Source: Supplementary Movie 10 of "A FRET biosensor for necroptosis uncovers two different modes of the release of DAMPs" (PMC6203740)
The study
The authors follow cultured cells given necroptosis-inducing stimuli and ask, cell by cell, how danger-associated molecules such as the nuclear protein HMGB1 get out of dying cells.

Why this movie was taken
It is one of the single-cell recordings of HMGB1 release. A mouse fibrosarcoma L929 cell expressing HMGB1-mCherry (magenta) sits in a microfabricated well whose glass floor is coated with anti-mCherry antibody. It is treated with TNF plus the caspase inhibitor zVAD. Upper panel: TIRF image of the well floor, which reports HMGB1-mCherry that has left the cell and been captured by the antibody. Lower panel: the same well in bright field, merged with epifluorescence of HMGB1-mCherry inside the cell. The printed clock runs from 0 to 359 min, with frames about 2 min apart; whether 0 is the moment of treatment is not stated. The printed scale bar is 50 µm (the supplementary text says 25 µm).

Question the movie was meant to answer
Does HMGB1-mCherry leave this cell, and if so when, over what time course, and how do the cell's appearance and internal signal compare?

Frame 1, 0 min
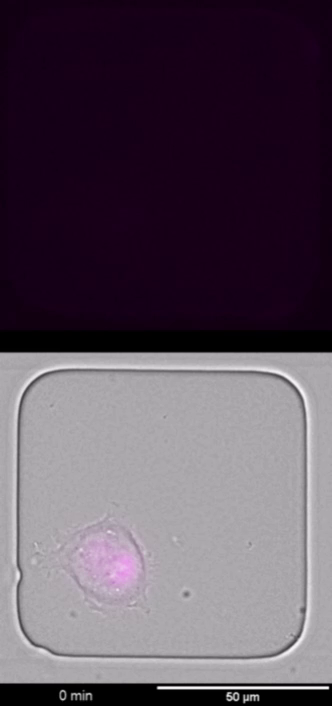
A single L929 fibrosarcoma cell is still intact and holding its HMGB1-mCherry inside. It is attached to the well floor, with fine protrusions or retraction fibres around a sharply outlined body. HMGB1 normally binds DNA loosely and exchanges rapidly with the nucleoplasm, so it becomes a danger signal only once it passes both the nuclear envelope and the plasma membrane. Here the reporter is brightest in an off-centre region, probably the nucleus or part of it, with weaker signal through much of the remaining cell body. Without a nuclear marker, I cannot tell how much is already cytoplasmic.

TNF engages TNFR1, and zVAD blocks the caspase-8 activity that would otherwise restrain RIPK1 and RIPK3. In other work, RIPK3 then phosphorylates MLKL, which oligomerises and permeabilises the plasma membrane. None of these proteins is visible here. The experiment asks when that route lets HMGB1 out, and whether it leaves in a burst or a slow leak.

The anti-mCherry floor acts as the detector, and TIRF reads only the thin layer at the glass. Apart from a trace of glow confined beneath the cell, probably intracellular reporter, it is blank, so no clear HMGB1 capture is present yet. If treatment has already begun, this cell has not visibly reached the lytic step.

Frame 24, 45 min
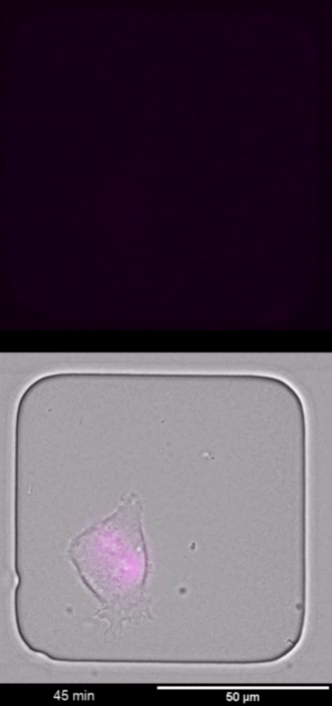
The cell is still alive and running its motility machinery, which needs ATP, a working actin cytoskeleton and a sealed membrane. Its ruffled protrusion facing the nearest well wall extends until about 23 min, is drawn back by about 29 min, is thrown out again at about 33 min and is gone by 45 min. Protrusions also persist or regrow at the two ends roughly perpendicular to it. The body becomes an angular shape with smooth, straight sides between these ends, probably edges held under actomyosin tension between adhesions. Actin polymerisation presumably drives the ruffles. I see no rounding, swelling or ballooning, so if TNF and zVAD are already acting, any RIPK1–RIPK3 signalling has not visibly disrupted the cell.

HMGB1-mCherry stays inside without clear loss. The floor around the cell remains blank, and the trace of TIRF glow stays under the cell as it moves, which argues against a detectable slow leak. The reporter now often resolves into two bright regions, suggesting a lobed nucleus or two nuclei, though focus could contribute.

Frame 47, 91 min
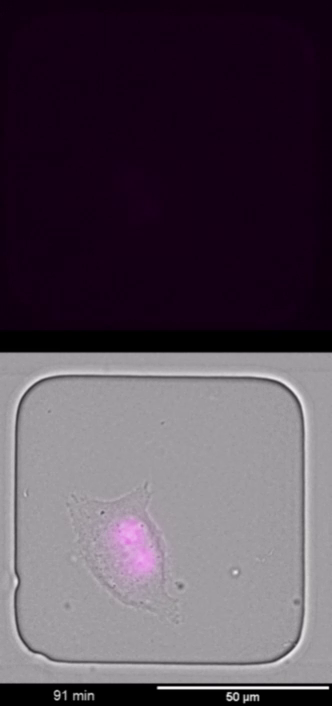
The cell is still alive and has spread into a flatter shape, with no sign of necroptotic lysis. It pushes a thin, ruffled lamella back out toward the nearest wall, probably by actin polymerisation and new adhesion, and part of that edge withdraws between 83 and 91 min. This cycling argues for a sealed, ATP-supplied cell rather than one swelling through MLKL damage.

HMGB1-mCherry remains concentrated in two adjoining bright bodies, now clearer against a dimmer cytoplasm. This strengthens the case for two nuclei or one deeply lobed nucleus. The sharpening probably reflects flattening or better focus as much as any redistribution.

The faint TIRF glow beneath the cell strengthens, most clearly from about 60–85 min, into a two-lobed patch directly under these bodies, and then weakens again by 91 min. Captured protein should not fade like that. Because the patch also matches the nuclei and does not spread beyond the cell, I read it as intracellular HMGB1 lying nearer the glass in the flattened cell, or stray excitation. A tiny leak trapped under the cell cannot be excluded.

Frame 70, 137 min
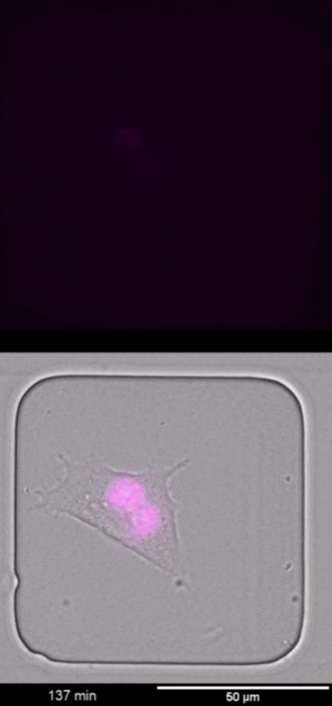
The cell is still alive and has crawled across the antibody-coated floor, carrying its nuclei about 12 µm, or one nuclear diameter, by 137 min. A broad ruffled lamella spreads ahead of the nuclei until about 121 min, then narrows into pointed processes. The opposite end withdraws and later re-extends as a tapered pole, leaving long, taut edges between probable adhesions. This remodelling needs ATP and adhesion turnover, so it argues against MLKL-driven membrane failure; I see no swelling or rounding.

HMGB1-mCherry stays inside, and its two bright bodies now look rounder, with a clear constriction between them, making two nuclei more likely than one lobed nucleus. Thinner cytoplasm or better focus could explain their sharper contrast.

The faint TIRF patch brightens two- to threefold over local background, mostly beneath the leading nucleus, but it moves with the nuclei and leaves no trail. Antibody-captured protein should stay behind, so this strengthens the reading of intracellular signal reaching the evanescent field, with no detectable release yet.

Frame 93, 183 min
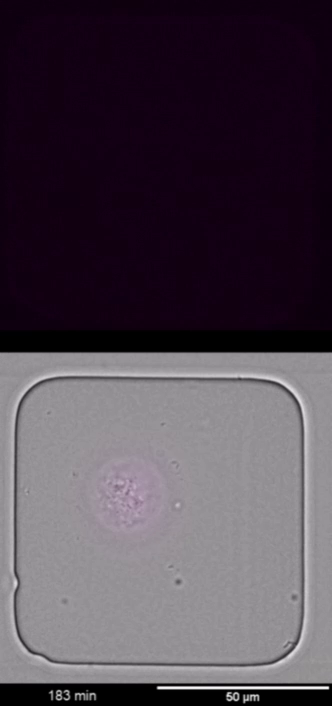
The cell has stopped crawling and entered necrotic ballooning, with its nuclear compartments failing before its rounded shape is complete. From about 143 min HMGB1-mCherry turns patchy, first in one nucleus and by 149–153 min in both, as the nuclei draw together and the cytoplasm becomes coarsely granular, while the processes are still attached. By 159 min the reporter is dimmer and blurs into the surrounding cytoplasm, suggesting leakage through the nuclear envelope. The same group reports that HMGB1 reaches the cytosol before plasma membrane rupture in necroptotic L929 cells [PMC6551708]. Between 159 and 167 min the cell abruptly withdraws its processes, leaving thin retraction fibres, and becomes a smooth oval, then by 175 min a sphere with a clear margin around granular contents. MLKL-driven ion and water entry, with loss of cortical anchorage, would explain this, though MLKL is not visible.

By 183 min the sharp membrane outline is nearly lost and the reporter is weak and diffuse. Damage that admits ions and water is likely, but this does not show that HMGB1 can cross the membrane, because dilution through a taller body that rises out of focus could also dim it.

The antibody floor still shows no captured HMGB1. The faint TIRF patch shrinks from about 147 min, as the nuclei change, and vanishes by about 167 min, supporting its intracellular origin. Nuclear exit and ballooning therefore precede any detectable release; a leak below detection remains possible.

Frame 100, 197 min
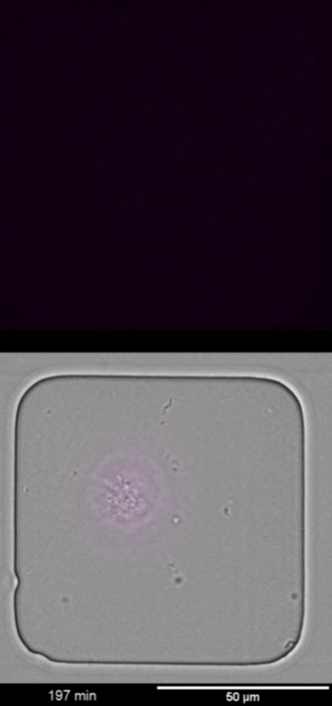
The cell stays in the ballooned state without an obvious collapse, and this interval shows no detectable HMGB1 release. Its granular contents, probably organelles and condensed cytoplasm, stay gathered in the centre, surrounded by a smoother, faint zone whose outer boundary is hard to place. HMGB1-mCherry still spreads weakly through the core and this zone, dimming a little further without abrupt loss, and the antibody floor remains blank about half an hour after rounding.

Ballooning alone does not show that the membrane passes a fusion protein of roughly 50 kDa. Ion and water entry through limited MLKL damage could swell the cell while retaining much of the reporter. In other work, ESCRT-III removes damaged membrane as vesicles and delays the time active MLKL needs to break membrane integrity [PMC9622947]. Neither protein is visible here. A slow leak below the detection limit, or poor capture, also remains possible, because defocus of the tall cell makes the internal signal a weak measure of loss.

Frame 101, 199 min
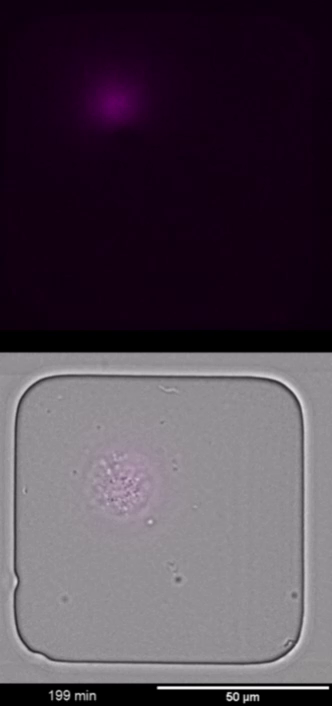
The cell now releases HMGB1-mCherry: about half an hour after it rounded, the antibody floor goes from blank to a clear local signal within one roughly 2 min frame interval. The signal peaks at one side of the cell and fades outward with no cell-shaped edge, as expected when protein leaves a small source and binds while diffusing. The peak lies about 12 µm from the centre of the earlier granular core, near the margin of the swollen body rather than centred beneath it. Because the TIRF patch matched the nuclei closely while the cell was alive, the two panels are well aligned, so this suggests a localised membrane breach.

In the same interval the granular contents spread into a broader, better-resolved disc and shift about 3–4 µm toward the captured peak, so that their rim overlies it. The swollen cell has probably burst on that side, with its contents pushed toward the opening as it loses tension and settles toward the floor. This favours an abrupt onset after delayed membrane failure, though MLKL and any exhausted repair are not visible.

The reporter in and around the core brightens by about a third instead of emptying, probably because the contents settle into focus, with some glow from captured protein. Release is therefore probably far from finished. HMGB1 pressed nearer the glass could contribute to the floor signal; captured protein should persist there.

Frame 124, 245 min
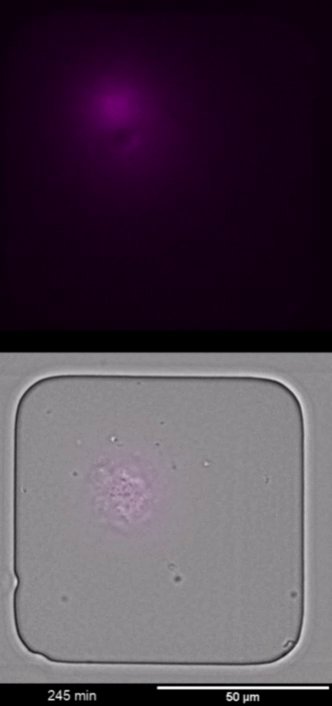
The dead cell keeps hold of most of its HMGB1-mCherry after the breach and leaks it slowly: onset was abrupt, but release is prolonged. The first pulse is followed by a near-pause, with little more captured until about 225–229 min; supply then picks up, so that captured signal has roughly tripled since 199 min. The original peak stays fixed at the edge of the remnant and brightens modestly, while most of the gain is in a wider halo. Free protein should cross this distance in seconds to a minute, so the slow growth points to continued supply, probably HMGB1 escaping slowly from chromatin or the collapsed contents. Partial resealing or a plugged opening could explain the pause. Local antibody saturation or unbinding and rebinding could also widen the halo.

A dark patch beneath the granular core, already faint at 199–203 min, stands out more as the field around it fills, and signal appears on its far side by about 235–245 min. The remnant probably presses against the glass there and blocks antibody access. This supports the panel alignment and the off-centre breach.

The core persists as an irregular granular mass, having drifted back from the breach by about 215 min. Its weak reporter does not decline, suggesting incomplete emptying, though glow from captured protein may contribute.

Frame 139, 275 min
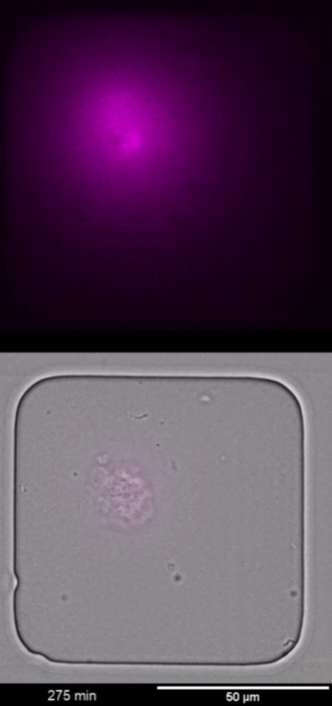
The dead cell has entered a faster phase of HMGB1 release. The speed-up that began around 229 min continues without a sharp step: the capture rate more than doubles between 245 and 275 min, and captured signal grows about three- to fourfold while its halo extends much farther across the antibody floor. The 199 min burst has therefore delivered only about a tenth of what is captured by now, and local antibody saturation cannot explain the earlier slow growth, because the same central area still brightens.

A second focus develops beneath the far side of the granular core, overtakes the original off-centre peak by about 265 min, and largely fills in the dark patch. HMGB1 probably now leaves from the nuclear remnant itself or through another opening, reaching glass that was previously blocked; reporter within the core settling against the floor could add to this focus, but not to the wide halo.

The core hardly changes shape, so no second collapse accompanies the acceleration. Further membrane breakdown or loosening of chromatin are my guesses for the cause. Internal reporter shows no clear matching loss, though overlying glow from captured protein could mask it.

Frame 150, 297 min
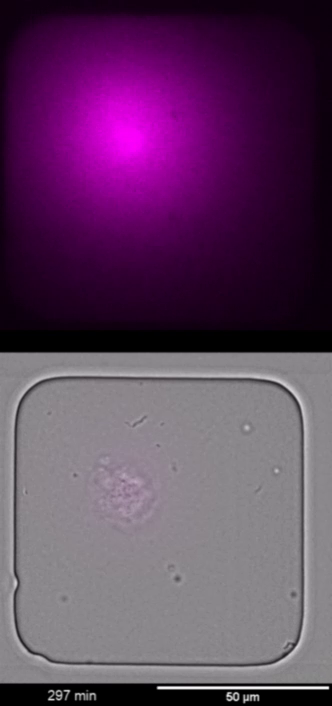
The dead cell keeps releasing HMGB1-mCherry, now nearly 100 min after the first breach, and at its fastest pace so far. Because the antibody floor accumulates what it captures, its steady brightening from 275 to 297 min means that supply continues, with the steepest gain around 280–295 min; a plateau would suggest that the source or the binding sites were running out. The halo now reaches the nearer well walls, while the far side of the floor stays dim, so most protein still binds close to where it escapes.

The focus beneath the granular core now dominates, and by 293–297 min it has merged with the original peak into one almost symmetrical gradient. The remnant as a whole now probably acts as the source, with HMGB1 coming off chromatin and escaping through broad membrane gaps. Reporter settling near the glass may add to the centre, where the display is close to saturation.

The core keeps its shape, so continued release needs no further visible collapse, but its weak reporter begins to fade from about 285 min. That is the first internal loss to accompany capture, and it suggests that the store is being drawn down.

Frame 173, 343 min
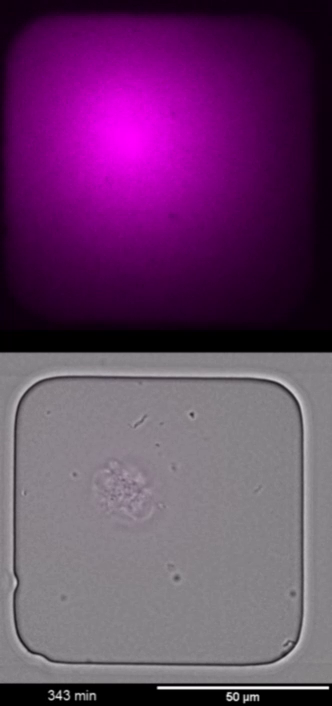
The dead cell's HMGB1-mCherry release slows and nearly stops, more than two hours after the first breach. Captured protein accumulates ever more slowly as the halo spreads to more of the well: the gain has largely flattened by 319–327 min, small increments continue to about 340 min, and then the level holds. Display clipping could hide further growth at the centre, but the dimmer, unclipped halo follows the same course. The floor there remains well below the central signal, so its antibody is probably not full, and the source running out is the better explanation. Bleaching that balances a residual leak could also flatten the curve, but a second cell filmed in the same way loses only a few percent of its captured signal in about 100 min, so this effect is probably small.

The remnant supports exhaustion: its granular core persists, slightly more compact, while the weak reporter in and around it fades. Glow from captured protein should not fade while the floor stays bright, so some of that earlier signal was probably real HMGB1 still held in the remnant. A faint tint remains, so a small, tightly bound fraction may be left.

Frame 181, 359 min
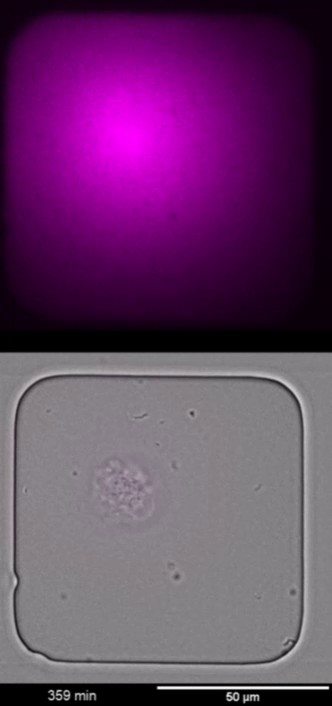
The dead cell has essentially finished releasing HMGB1-mCherry. The captured signal and its halo show no change beyond frame-to-frame flicker from 343 to 359 min, so the plateau has now lasted about 15–20 min. The captured gradient neither spreads nor flattens, as expected if the antibody holds HMGB1 firmly. This makes unbinding and rebinding an unlikely cause of the earlier widening of the halo, and favours continued supply from the cell. The lack of dimming also argues against substantial bleaching at the floor, unless a residual leak happens to balance it.

The granular remnant stays in place with a faint reporter tint, perhaps a small fraction still bound to chromatin or trapped in collapsed contents, although captured protein could contribute glow.

For this cell, then, HMGB1 leaves its nuclear compartments and the cell balloons before any release is detected. Export begins abruptly about half an hour after rounding, nearly pauses, accelerates progressively from about 229 min, is fastest around 280–295 min, and ends about 140 min after it began. This fits the sustained mode of release, lasting more than 100 min, that the same group separates from a burst mode finished within 10 min [PMC6551708].

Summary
TNF with caspases blocked should drive RIPK1–RIPK3–MLKL necroptosis. None of these proteins is labelled, so the movie shows their likely consequence: the loss of two barriers around HMGB1. Until about 137 min the L929 cell spreads, ruffles and crawls, holding HMGB1-mCherry mainly in two adjoining nuclear bodies. A faint TIRF patch, traceable beneath the cell from the start, travels with them, so it is probably intracellular. From about 143–159 min the nuclear reporter turns patchy and blurs into the cytoplasm. The cell rounds at 159–167 min and balloons by 175–183 min, probably through ion and water entry, while the antibody floor stays without detectable capture. Between 197 and 199 min a local captured signal appears near the margin of the swollen cell, and the granular contents shift toward it, suggesting that the membrane gives way there. Capture nearly pauses, accelerates progressively from about 229 min, is fastest around 280–295 min, spreads across the well, and reaches a plateau by about 340 min. A granular, faintly labelled remnant persists to 359 min.

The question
Yes, HMGB1-mCherry leaves this cell. Detectable release starts between 197 and 199 min, about half an hour after rounding, and lasts about 140 min. Its onset is abrupt but its course is sustained: the first pulse is under 5% of the final captured signal, and about four fifths is captured after 255 min. A companion cell (Supplementary Movie 9), filmed the same way, gains nearly all its capture within about 6 min, so the slow course here belongs to this cell rather than to the detector. The internal signal is a poor guide to export: it loses nuclear confinement and dims before capture begins, brightens slightly at the breach, and fades again only from about 285 min. The movie answers timing and order clearly (137, 183, 197, 199, 265, 297, 343 and 359 min), but amount only partly. Detection limits, TIRF clipping, defocus of the rounded cell and glow from captured protein prevent a balance of loss against capture, and the treatment time is unknown.

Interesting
1. HMGB1 loses nuclear confinement before rounding is complete. The nuclear envelope may leak first, or HMGB1 may be actively exported. I am fairly sure of the order, because the nuclei turn patchy while the cell is still attached and the well edge stays in focus; the same group reports this order and attributes it to MLKL-dependent nuclear permeabilisation [PMC6551708]. Co-imaging a lamin or histone marker and an inert NLS-tagged fluorescent protein would separate the causes.

2. The ballooned cell shows no detectable release for about half an hour. Small MLKL lesions, perhaps limited by ESCRT-III repair, may pass ions and water but retain HMGB1. The delay is clear; its cause is a guess. Dyes and dextrans of graded size, with ESCRT-III knockdown, would test it; repair predicts a shorter delay after knockdown.

3. Release nearly pauses, then accelerates from about half an hour after the breach without visible collapse, and its focus moves from the cell margin to beneath the core by about 265 min. Chromatin may loosen, or a second opening form. I am sure of the acceleration, less of the moving source. Comparing free mCherry with DNA-binding-deficient HMGB1, alongside 3D membrane imaging, would distinguish these.

